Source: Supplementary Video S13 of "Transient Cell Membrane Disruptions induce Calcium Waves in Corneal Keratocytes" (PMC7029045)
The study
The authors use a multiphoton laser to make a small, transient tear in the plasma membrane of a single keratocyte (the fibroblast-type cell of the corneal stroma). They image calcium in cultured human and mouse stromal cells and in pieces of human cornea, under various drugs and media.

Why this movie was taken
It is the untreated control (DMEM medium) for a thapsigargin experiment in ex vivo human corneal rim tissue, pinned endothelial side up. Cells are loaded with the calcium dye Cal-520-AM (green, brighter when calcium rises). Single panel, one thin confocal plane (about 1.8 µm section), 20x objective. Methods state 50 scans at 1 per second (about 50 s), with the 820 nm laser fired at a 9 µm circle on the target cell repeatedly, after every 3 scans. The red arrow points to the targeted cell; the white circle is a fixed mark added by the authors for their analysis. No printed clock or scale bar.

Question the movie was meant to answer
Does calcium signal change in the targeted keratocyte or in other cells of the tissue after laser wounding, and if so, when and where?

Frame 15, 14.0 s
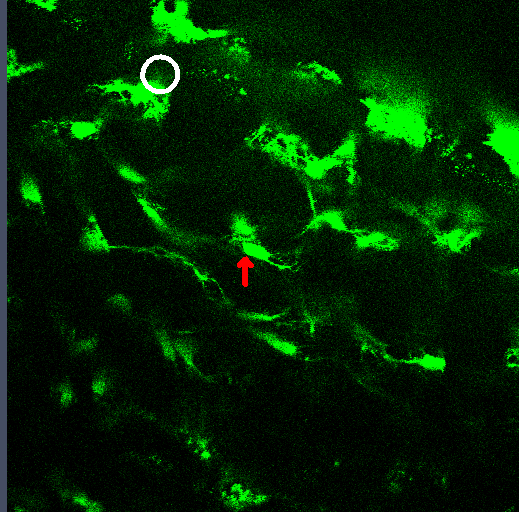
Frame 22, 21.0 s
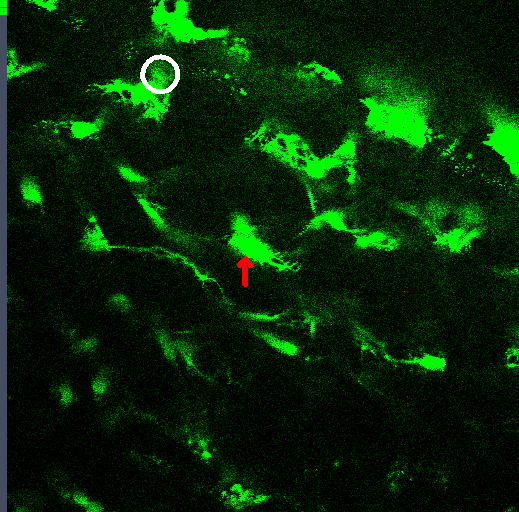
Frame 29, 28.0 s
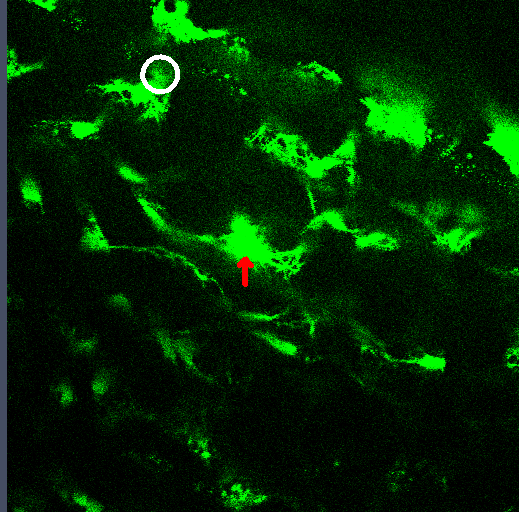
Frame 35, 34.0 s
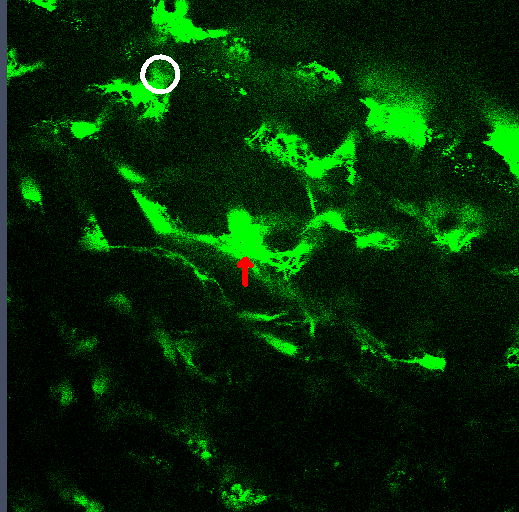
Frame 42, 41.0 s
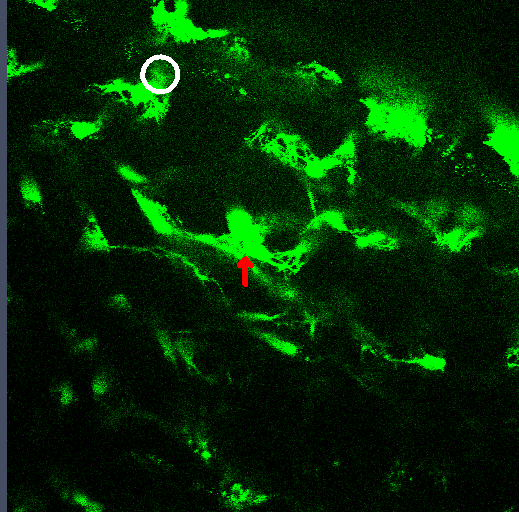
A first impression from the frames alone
Calcium advances like a ratchet: about one new compartment is recruited per laser cycle. Frames: new parts light at 16 s (target edge), 19 s (gap), 22 s (meshwork), 25 s (strand), 28 s (diffuse neighbour), 31 s (near end of the elongated cell), 34 s (its far end), and 37 and 40 s (extension toward the forked cell). Between steps the boundary is nearly static. A self-propagating calcium wave would keep moving between pulses. Inference: spread is driven by dose, with each pulse adding enough calcium or messenger to cross the next threshold or junction, so range may depend on pulse number rather than on time since wounding.

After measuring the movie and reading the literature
Stepwise calcium spread mostly reflects unrecorded laser pauses
Calcium seems to spread through the corneal cells in jumps, one after each laser shot, but fading signals and distant cells jump on the same frames, so most likely about 3-4 seconds went unrecorded around each shot while an ordinary continuous wave kept moving.

The deciding test, reading the scan timestamps or stopping the laser mid-wave, cannot be run on these files, so what follows is strong indirect evidence, not proof.

After one keratocyte in a human corneal rim is wounded, calcium signal spreads into its processes and neighbours. The first reader saw it advance in jumps, about one per laser cycle, and inferred that each pulse pushes it past the next barrier.

The jumps are real. A border mark on frames 1, 4, 7 and so on very probably records each shot; in a single-shot culture movie it appears once, just before the response. In S13 80% of responding pixels make their largest step just after a mark. All five rim movies opened are locked this way; the single-shot movie is not. 'One compartment per cycle' is too tidy: two shots light several parts together, the last two claimed steps are weak, and the front creeps between shots.

The locking does not show that pulses drive the spread. Shots that add calcium should not make signals fall in steps, yet near-target falls step on the same frames in five of five rim movies, and far falls in four of five. Beyond 40 px, 138 of 248 falling tiles are steepest across a shot, against 5 of 27 in the single-shot movie. Remote rises step in five of five, and even small changes before any large response do, though weakly in S13. Something shared by rising, falling, near and far signals points to the clock. Figure 1b agrees: its first interval is about 4 s, later ones about 1 s.

Several results do not fit neatly. One gap length does not suit every movie: about 3 s works for three, S13 prefers 4-7 s, and S12 hardly improves. Near rises in S12 and S28 are not dominated by post-shot frames. In one test the two unfired intervals differ, which a simple gap does not predict. Drift gave no independent clock. An extra kick from each shot therefore remains possible.

The paper reports only spread distance in rims; Figures 4, 5 and 9 contain no time course, and the text read mentions neither steps nor gaps. The practical lesson is that speeds and delays should not be read from frame counts here: with 4 s intervals S13 would last nearly 100 s (inference).

A lead remains: targets stay nearly silent for the first few shots. The first clear jump follows shot six in three of five movies, shot four in one and shot seven in one. Cause untested.

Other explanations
Dose ratchet as main cause, about 8%. For: perfect phase locking; S13 near rises 6.1 [5.5-6.8] exceed the 4 expected from Figure 1b; rises are slightly more locked than falls. Against: falls, remote rises and pre-response changes share the locking; near rises fail in S12 and S28; rise ratios do not consistently exceed fall ratios.
Gap plus a real extra kick per shot: not excluded, about 25% that some kick exists; as the larger of the two causes it falls under the 8% above.
Laser bleaching or dye loss producing stepped falls, about 7%: possible in the 9 um target and its connected cytoplasm; does not explain remote rises or pre-response changes of both signs.
Flash, display change or movement, about 2%: background flat, drift tiny, steps persist.
Chance, under 1%: 5 of 5 rim movies, 0 of 1 control.

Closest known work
Nearest: PMC7029045 (source, opened): same movies and firing schedule; reports maximum spread distance. Left as new here: the firing marks, the phase locking of rises and falls, and the inferred time gap, a caution about timing rather than biology. PMC11023258 (opened, keyword passages): corneal epithelial follow-up with the single-time bleaching setting for cultured cells; same kind of wound wave; no pulse-by-pulse recruitment in passages read. PMC8476025 (opened, keyword passages): Drosophila laser wounds, size of calcium entry zone follows laser energy; dose sets extent, but no pulse-by-pulse advance in passages read. PMC2928752 (not opened, abstract opening only): modelled astrocyte waves through gap junctions. Five searches showed no title or abstract opening reporting one compartment per pulse.

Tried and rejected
Drift and static-region change as a clock: no phase signal. First decay test had windows touching the measured steps; redone with separated windows, rotated phases and S15 control. Single-gap fit repeated with polynomial degrees 4-8: works in S14, S28, S11, depends on degree in S13, nearly uninformative in S12. My earlier wording that all five targets first jump at shot six was too strong and is withdrawn.

